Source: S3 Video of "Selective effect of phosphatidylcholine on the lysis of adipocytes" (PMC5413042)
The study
The authors compare phosphatidylcholine (PPC) and deoxycholate (DC), the two main components of an injectable formula used to reduce local fat deposits. They test each on cultured mouse 3T3L1 preadipocytes, on adipocytes differentiated from them, and in rat inguinal fat pads.

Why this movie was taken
It is one of four live confocal movies (preadipocytes or adipocytes, each with PPC or DC). This one shows differentiated adipocytes treated with 0.025% PPC (the related figure legend says 0.03%) for eight hours. PPC was added from an ethanol stock. Single greyscale panel with black side borders; no fluorescent marker is mentioned and the image looks like transmitted light. The white dots in the cells are lipid vacuoles of mature adipocytes. Not every cell in such a culture is fully differentiated. There are 183 frames; no clock is printed and the frame interval is not stated (about 2.6 min if evenly spaced over eight hours). A scale bar is at upper right; its length is not given for the movie (20 µm in the related figure).

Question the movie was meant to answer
What happens, if anything, to the adipocytes and their lipid vacuoles during eight hours in PPC?

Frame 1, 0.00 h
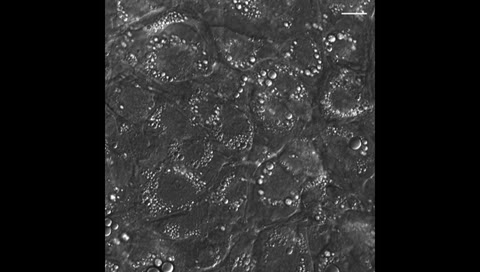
These are 3T3-L1 adipocytes, fat cells that store triglyceride in droplets, each with a neutral-lipid core wrapped in a phospholipid monolayer and coat proteins such as perilipin. In work on adipocytes generally, droplet size reflects a balance: esterification and droplet fusion enlarge the stores, while ATGL, hormone-sensitive lipase and monoglyceride lipase break triglyceride down to fatty acids and glycerol. PPC is itself a main phospholipid of cell membranes and droplet surfaces. The experiment therefore asks whether adding it merely supplies membrane lipid, mobilises the stored fat, or injures the cell, as a detergent such as deoxycholate would by dissolving the plasma membrane.

At the start the culture looks intact. The cells form a nearly continuous, flattened sheet with no blebs or obvious detachment. Lipid, visible because it refracts light more strongly than cytoplasm, rings a smooth central area in many cells, probably the nucleus and its surroundings. The droplets are multilocular, as is typical of this line in culture, and cells differ in maturity: some hold strings of large droplets, others crowds of tiny ones, and a few hold almost none, probably being incompletely differentiated. This single frame cannot show whether fat is being stored or released.

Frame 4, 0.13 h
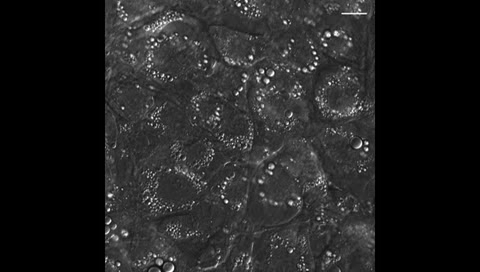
The adipocytes keep their membranes and fat stores through the first eight minutes or so. The larger droplets can be followed individually, including the string in the upper adipocyte and the cluster in its neighbour below, and they neither shrink nor fuse in any clear way. No cell bursts or blebs, which argues against rapid, detergent-like lysis, though slower injury or lipolysis remains possible. Lipolysis too small to change droplet size would not show here.

Several cells do shift slightly, mostly late in the interval. The adipocyte full of small droplets near the right edge now has a rounder outline, and it and its neighbours above move a little relative to cells elsewhere, carrying their droplets with them. This could be an early change in cytoskeletal tension or adhesion, or an ordinary adjustment to the added medium. The focal plane also seems to have changed, so sharper cell margins and missing or newly visible small droplets are weak evidence of remodelling.

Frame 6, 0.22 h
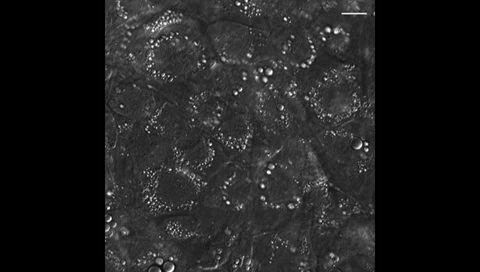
The adipocyte full of small droplets near the right edge is now flattening and spreading. Its compact ring of lipid opens outward, mostly toward its left-hand neighbour and downward, and its droplets become more separated, especially late in the interval. The rounder outline noted earlier was therefore transient, not the start of sustained rounding or detachment. In that neighbour, the large inner droplet moves away from the spreading cell, while the cluster of big droplets at its upper edge barely shifts. This is probably local cytoskeletal rearrangement, perhaps with the two cells pushing on each other. It could be a response to PPC or ordinary motility; without an untreated culture the movie cannot say.

The largest droplets elsewhere keep their size and position, and no cell blebs or is seen to burst. Small lipid, however, becomes less distinct in patches: the left-hand neighbour, the lower-centre cell and a cell near the bottom edge each show fewer fine droplets, while the lower-left ring keeps nearly all of its own and stays sharp. A uniform change of focus should not spare one cell, so local changes in cell height or a real change in lipid are possible, and the frames do not separate them.

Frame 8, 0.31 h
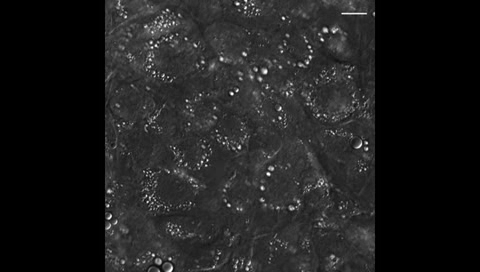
The adipocytes in the upper middle of the sheet are now sliding together toward the left. The large-droplet cluster, the paired droplets beside it, the U-shaped string above and the arc-shaped lipid in the cell below all move that way, slightly faster late in the interval. Cells near the left edge, the string of large droplets in the lower middle and the big droplet at the right barely move, so this is not drift of the whole field. Probably actomyosin tension is pulling on cells linked by contacts or shared matrix, though the cause may not be PPC.

This weakens the earlier idea that the spreading right-hand cell simply pushes its neighbour: that cell now changes little, and the cluster farther away moves more than the neighbour's inner droplet.

The larger droplets stay separate, without clear fusion, and no cell blebs or bursts. The cluster's largest droplet has lost the shaded relief it had at the start, while the big droplet at the right keeps its relief and the lower-left ring its sharp grain. The cluster has therefore probably moved out of the focal plane as its cell changes height, and its droplet size cannot be compared closely with the start. Tiny droplets keep fading in the neighbour and the lower-centre cell, through such height changes or real loss.

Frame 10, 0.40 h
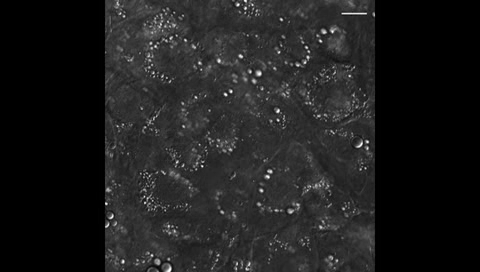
The coordinated slide continues and now includes more of the sheet, with central adipocytes moving left and slightly toward the lower cells, faster late in the interval. The cell with arc-shaped lipid moves most: its whole arc shifts left and its right arm folds inward, so the droplets crowd along its lower side. This probably reflects the rear of the cell retracting as actomyosin tension shortens it, though tilting could exaggerate the crowding.

The lower-middle cells now move too. The small curved string travels left and down farther than the neighbouring string of large droplets, widening the space between them. These adipocytes therefore do not move as one rigid block, while the upper-left ring and the big droplet at the right stay nearly still.

The larger droplets remain separate, and no cell blebs. Fine lipid and cell margins are nevertheless fading: the lower-centre cell is down to less than half the small droplets it showed at 0.13 h, and across the field about a fifth of those are no longer distinct. Cell reshaping and this loss of visible small lipid therefore run together. Lipid carried out of the focal plane, flattening of the cells or real depletion could each explain it; whether PPC drives it remains open.

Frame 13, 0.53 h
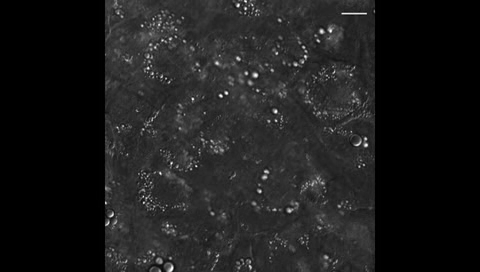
The adipocytes in the middle of the sheet are still being drawn left, but the pull is now easing. The cell with arc-shaped lipid and its lower-left neighbour travel farthest in the first half of the interval, then slow. The small curved string below also moves well to the left. A speck between these cells stays put, so it is probably fixed to the dish and the cells are sliding relative to the substrate.

The movement also deforms cells. In the lower-middle adipocyte, the left end of its droplet string advances while the large droplet at the right barely moves, so the string lengthens. Its right-hand neighbour instead draws its tiny droplets into a tighter arch. Uneven contraction and adhesion probably explain this better than uniform shrinkage. The upper-left ring remains nearly still.

The larger droplets stay separate, without clear fusion. Small lipid continues to vanish from view, most in the neighbour below the large-droplet cluster, so that about a third of the fine droplets countable at 0.13 h are no longer distinct, and the thin lines between cells fade. The speck and the lower-left ring stay sharp, so drifting focus is a poor explanation. The cells may be flattening, shifting lipid out of plane, or losing membrane and fat; this view cannot tell which, nor assign it to PPC.

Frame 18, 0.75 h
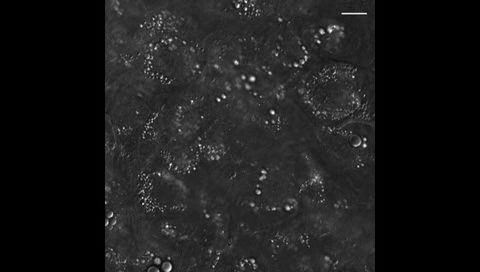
The central adipocytes change direction and then almost stop, so tension in the sheet seems to be redistributing rather than steadily tearing it apart. The large-droplet cluster and paired droplets first move left, then toward the lower cells, and slow clearly after about 0.66 h. The cell with arc-shaped lipid also moves downward, closing slightly on its lower-left neighbour.

Beyond that neighbour, the cell with the lower-left ring of small droplets narrows: its right arm moves left while its left side stays put. It is probably anchored there and squeezed or contracting. In the lower-middle adipocyte, the large right-hand droplet now follows the rest of the string left, consistent with a lagging end releasing after the earlier stretch.

The large droplets persist at similar size, and no cell is seen to burst. The fading of small lipid pauses, with nearly as many distinct fine droplets at the end of the interval as at its start. Two bigger droplets become distinct at the lower edge of the arc-shaped cluster, but that lipid is blurred, so this cannot be called fusion. Without an untreated culture, the movement cannot be assigned to PPC.

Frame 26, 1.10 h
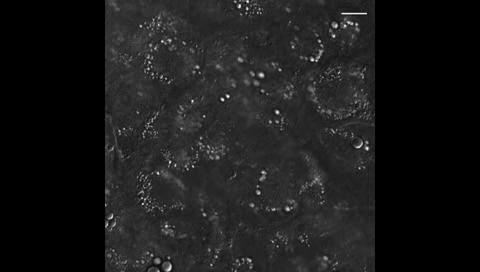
The adipocytes in the upper right half of the sheet have reversed course and now slide right and slightly upward, so tension is shifting back and forth rather than building toward detachment. The cell with the U-shaped string moves farthest, starting slowly, going fastest from about 0.8 to 1.0 h and then easing. The large-droplet cluster moves a little over half as far, the paired droplets less still, while the upper-left ring and the lower-middle string hardly move. This falling gradient suggests pulling by cells at or beyond the upper right, passed on through contacts or matrix, though recoil from the earlier leftward pull could contribute.

The adipocyte full of small droplets shears as its upper and left parts shift right more than its lower margin, which is probably better anchored. In the top-right cell, crowded lipid opens into an arc of distinct droplets, by spreading, refocusing or both.

Large droplets still travel intact, without clear shrinkage, fusion or lysis. Such reversible motion suggests living, contractile cells, but does not implicate PPC.

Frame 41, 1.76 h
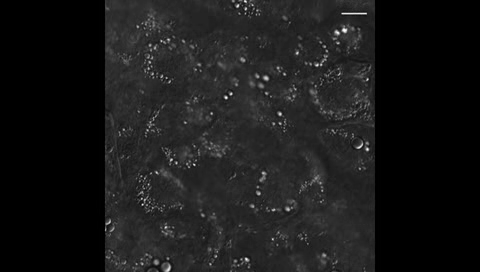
The upper right of the sheet seems to lose the pull that was drawing it right. The U-shaped string and the large-droplet cluster slide right until about 1.32 h, then step toward the lower cells between 1.41 and 1.54 h and stay there. The step is largest in the U-shaped string, smaller in the cluster and the left side of the adipocyte full of small droplets, and nearly absent in the lower-middle string. That gradient fits sudden release of an adhesion or contractile link near the upper right, though a contraction below could do the same. The top-right cell rearranges at the same step, its largest droplets now lying close together; their greater brightness may be refocusing.

Farther left, the paired droplets and the cell left of and below them keep creeping right and slightly upward, so tension is still being redistributed locally.

Large droplets persist without clear shrinkage or fusion, and no cell lyses. Fainter lipid in the arc-shaped cluster may reflect focus rather than lipolysis.

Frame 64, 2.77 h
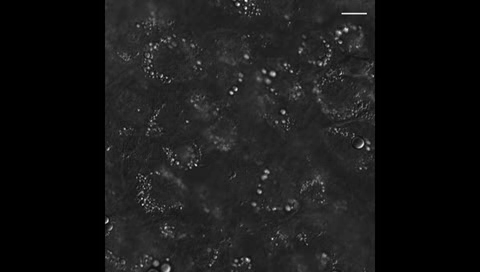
The centre of the sheet is moving right and up again. The pull that seemed lost at the upper right was at most interrupted, because the U-shaped string also creeps right. The paired droplets, the large-droplet cluster and the arc-shaped cell now travel farthest, about two and a half to three times as far as the U-shaped string, while the upper-left ring and lower-left cells barely move. With motion peaking centrally, traction by the central adipocytes themselves, or contraction between them and the upper right, fits better than pulling from the far corner alone. The cluster and pair move mainly right until about 2.3 h, then more slowly and with a stronger upward turn, as if the direction of tension had changed.

The arc-shaped cell partly reopens, its faint droplets outlining a broader ring. This suggests it is spreading again, though its lipid is blurred.

The larger droplets keep their size and spacing, and no cell blebs or is seen to burst. The fine lipid has not come back: nearly half of the small droplets distinct at the start can no longer be resolved, unevenly between cells. After nearly three hours in PPC the big stores persist, while the small ones are out of view, dispersed or depleted.

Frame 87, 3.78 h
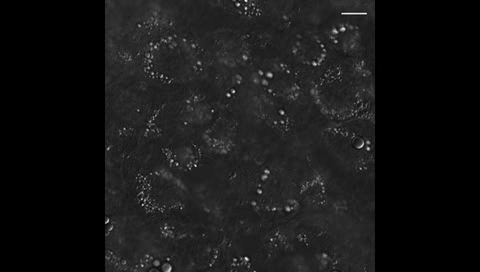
The upper right of the sheet lets go and recoils. Between the top-right cell and the adipocyte full of small droplets lies a flattened cell with sharp margins at the right edge. It holds until about 3.25 h, then its margins fade, disappearing by about 3.60 h, and its small droplets draw left into a compact patch, farther than any other lipid. The U-shaped string moves left with it, the large-droplet cluster about two thirds as far and the paired droplets about half, while the upper-left ring and lower-middle string stay still. The shift starts quickly and then slows, as expected when a stretched sheet loses an anchor. The flattened cell probably released an adhesion and retracted, although active contraction to its left could look similar. Tiny droplets in the cell beside it stay sharp throughout, so refocusing is unlikely to explain the lost margins; rupture and collapse of that cell would also erase them. This favours the upper right as a source of tension, alongside the central traction I suggested earlier.

The large droplets ride along without clear shrinkage or fusion. One local collapse or retraction does not show PPC toxicity, but lysis of this cell cannot be excluded.

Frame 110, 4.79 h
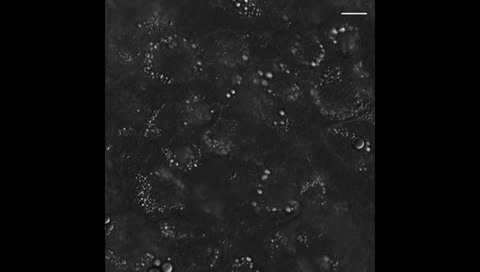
The adipocytes have almost stopped moving after the recoil. The large-droplet cluster, the paired droplets and the upper-left ring barely move, and the U-shaped string and top-right cell creep slightly left. A typical droplet group shifts about a quarter of a micrometre in this hour (if the bar is 20 µm), where early in the movie such groups moved some two micrometres in five minutes. The flattened cell at the right edge does not spread back or round up, and its lipid stays a compact patch. The sheet may have found a new tension balance after losing one anchor, or its cells may be losing the ability to move. Stillness this complete is not simple calm: droplet movements need ATP where tested, in a fungus (PMC4895713), so energy failure or death without bursting is a real alternative.

The arc-shaped cell's lower droplets drift a little further left. At the bottom edge, a cell's droplets open into a clearer arch as nearby lipid shifts slightly right, probably by local spreading.

The large droplets, including the big one at the right, keep their size and separation, and no cell blebs. Nearly five hours in PPC have not emptied the big stores, but that does not show that membranes are intact.

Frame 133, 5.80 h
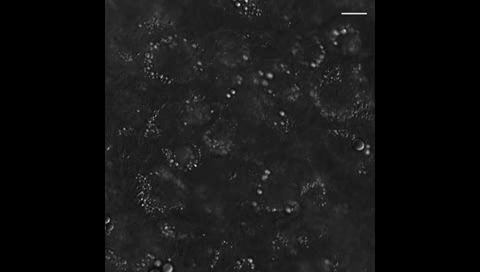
The adipocyte sheet stays almost motionless, with small adjustments confined to its right and lower edges. Along the right edge, the thin margin between the adipocyte full of small droplets and the cell holding the big droplet is already fainter by about 5.1 h and hardly visible by 5.6 h. Over the same period the big droplet and its small companions creep away from that boundary. Tiny droplets on both sides stay sharp, so refocusing is unlikely; the edge probably flattens as local tension relaxes, or the membrane there is lost. The top-right cell also edges right and toward the lower cells, ending its leftward creep, and the small arch at the bottom edge shifts right.

The upper-left ring, paired droplets and lower-middle string stay essentially still. The big droplet keeps its diameter, other large droplets remain separate, and no cell rounds up or blebs. Nearly six hours in PPC have therefore left the large droplets in place, though neither that nor the stillness proves the cells are alive.

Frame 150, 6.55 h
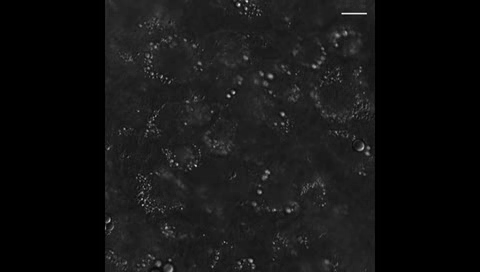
The adipocyte sheet remains nearly motionless, with a slow residual creep in its upper right. The top-right cell's large droplets keep shifting toward the cells below at an even pace, while its blurred interior moves less. That suggests a small local retraction or change in shape, although tilting could contribute. The U-shaped string and the flattened cell's lipid patch follow in roughly the same direction. The large-droplet cluster and the big droplet move less, and the upper-left ring and lower-middle string stay essentially still. This falling gradient is consistent with continued slow relaxation around the anchor that probably gave way hours ago, rather than a new wave of contraction. Such creep can be passive and need not mean that the cells are active.

The flattened cell's droplets look slightly more distinct, but refocusing could explain that. Large droplets remain separate and similar in size, and no cell visibly rounds up or blebs. After six and a half hours in PPC, the large stores are still not depleted; undetectably small lipolysis, and membrane failure that leaves droplets in place, remain possible.

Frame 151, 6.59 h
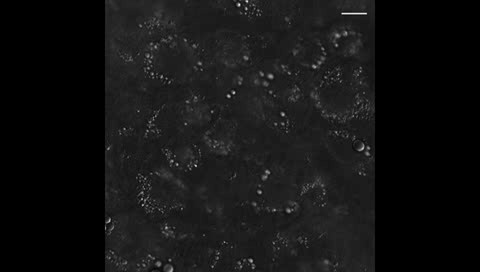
The adipocyte sheet does not visibly change in these two to three minutes, about one frame step. The top-right cell's large droplets, the U-shaped string, the large-droplet cluster and the big droplet at the right edge all hold their positions and sizes. The creep described earlier is therefore too slow to show over so short a time, and no anchor gives way abruptly as one probably did after 3.25 h.

Tiny droplets and the top-right cell's hazy interior differ slightly in clarity, but the change is spread over the whole field without any movement, as expected from the recording rather than the cells, so it does not indicate lipid gain or loss. No droplets fuse and no cell blebs or lyses. The interval is too short to test for slow lipolysis, and it adds only that there is no sudden membrane failure at this point in PPC.

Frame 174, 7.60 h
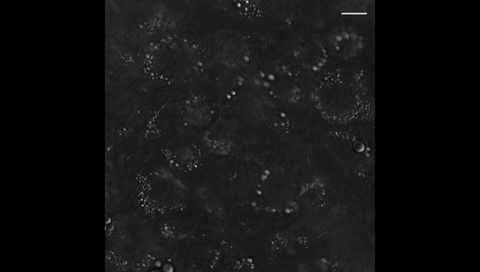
The adipocyte sheet remains almost motionless, and the slow creep continues mainly in its upper right. The top-right cell's large droplets shift gradually toward the cells below, with no sudden step. The U-shaped string and the large-droplet cluster follow by less, while the paired droplets and the cells on the left stay put. This same falling gradient supports slow relaxation around the probable lost anchor, rather than a new contraction.

From about 7.25 h, the top-right cell's hazy interior resolves into a more complete ring of lipid, while its largest droplets dim by about a third and look smaller. The cell may be drawing in or tilting, which would bring some lipid into the focal plane and carry the large droplets out of it; neither new droplet formation nor loss of stored fat can be inferred. At the bottom edge, some droplets edge left, probably through separate local tension.

The big droplet keeps its diameter, other large droplets stay separate, and no cell visibly blebs. After more than seven and a half hours in PPC, the movie shows no clear emptying of the large stores, though lipolysis too small to alter droplet size, or a membrane breached without visible bursting, remains possible.

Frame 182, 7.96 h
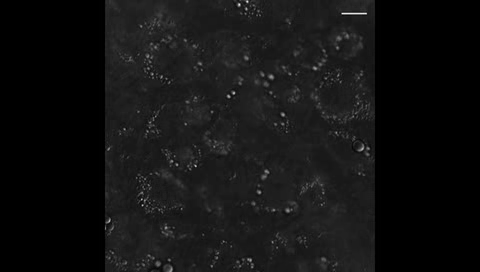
The adipocyte sheet is almost still over these last twenty minutes or so. The top-right cell's large droplets, the U-shaped string and the large-droplet cluster hold their places, so the slow relaxation has either ended or become too slow to detect. The top-right cell's lipid ring also stays as it was, and the big droplet at the right keeps its diameter with barely any shift.

Over nearly eight hours in PPC, then, these adipocytes rearranged, lost most of their visible margins and about half of their distinct small droplets, and then nearly stopped moving, while keeping many large droplets without clear shrinkage or fusion. That argues against wholesale emptying of the fat stores in this field. It does not rule out membrane failure or cell death: an adipocyte can lose its plasma membrane and leave its large droplets in place. Nor does it exclude lipolysis from small droplets or PPC uptake into membranes and droplet surfaces. Without untreated cells, neither the early movements nor the later arrest can be assigned to PPC with confidence.

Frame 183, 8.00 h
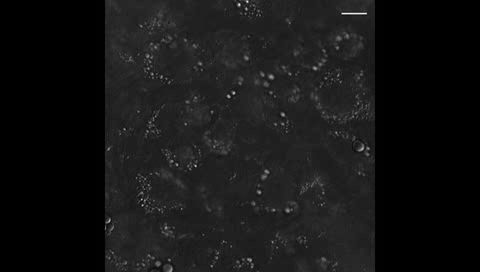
The adipocyte sheet does not visibly move over this last step of two to three minutes. The big droplet at the right edge, the small curved string near it, the large-droplet cluster and the top-right cell's lipid ring all hold their places and sizes, so the slow relaxation in the upper right has not resumed on this timescale. The whole field turns slightly brighter and softer in this last image, so its weaker tiny droplets do not indicate lipid loss.

The movie therefore ends with the large stores still packaged in separate droplets and no cell visibly blebbing. This brief interval cannot test slow lipolysis or viability, so it leaves the eight-hour reading unchanged: in this field, large droplets survive PPC, while the lost margins, the missing fine droplets and the near-complete arrest leave open that the adipocytes are injured or dead.

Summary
Adipocytes store triglyceride in droplets coated with phospholipid and protein; from other work, droplet size reflects the balance of fat synthesis, fusion and lipolysis. Here the cells form a linked sheet whose contacts and adhesions probably transmit actomyosin tension. In PPC, the right-hand adipocyte briefly rounds and then spreads (from 0.13 h). Central cells slide left until about 0.7 h, while the upper-left ring stays anchored. Over the same period, most by 0.53 h, cell margins and small droplets fade from view. A speck on the dish and several droplets stay sharp, so drifting focus is a poor explanation after about 0.35 h. The pull reverses toward the right from about 0.75 h and, after an interruption near 1.4–1.5 h, continues to 2.77 h. At about 3.25–3.6 h a flattened cell at the right edge loses its margins and retracts or collapses, and its neighbours recoil. Movement then nearly ceases, apart from slow creep in the upper right. Many large droplets ride through this without clear shrinkage or fusion.

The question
Partly answered. Large fat stores persist: the big right-hand droplet keeps its diameter from 0.00 to 8.00 h, and the large-droplet cluster and lower-middle string remain recognisable. The small stores do not all persist in view: about a third of the distinct droplets are gone by 0.53 h and about half by the end. In the lower-centre cell most are lost by 0.53 h. Defocus by changing cell height or real depletion could explain this. No cell visibly bursts or blebs, but that is weak evidence of health, because the margins vanish and movement all but stops. In the companion movies, preadipocytes in PPC keep crawling with visible margins to the end, and adipocytes in deoxycholate keep visible margins, fine droplets and some movement. The arrest is therefore not a general result of eight hours of imaging and may reflect injury particular to adipocytes in PPC. These are single fields without a vehicle control or viability marker. In other work, 24 h of PPC lowered 3T3-L1 adipocyte viability and raised caspase 3 activity and lipolysis, but did not affect viability or caspase 3 activity in fibroblasts (PMC6453443).

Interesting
1. The sheet shifts reversibly: the large-droplet cluster moves left until 0.75 h and is back at its start by 2.77 h. Adipocytes may share contractile tension. The movement is certain; its cause is not. Traction-force imaging with vehicle controls and a myosin inhibitor such as blebbistatin would test it.

2. Movement falls roughly a hundredfold between 0.4 h and 4.8 h. The sheet may have reached mechanical balance, but loss of ATP or death without visible bursting fits at least as well, given the moving cells in the companion movies. I am confident of the arrest, not the reason. ATP, mitochondrial potential and propidium iodide imaging, plus washout to see whether motion returns, would separate these.

3. Small lipid and margins fade unevenly: the lower-centre cell loses most distinct droplets, while the lower-left ring and the right-hand cell keep many. Cells may differ in lipolysis, membrane damage or height relative to the focal plane. Selective fat loss is only a guess. Z-stacks with BODIPY and a membrane dye, glycerol release and an ATGL inhibitor, with vehicle controls, would test it.

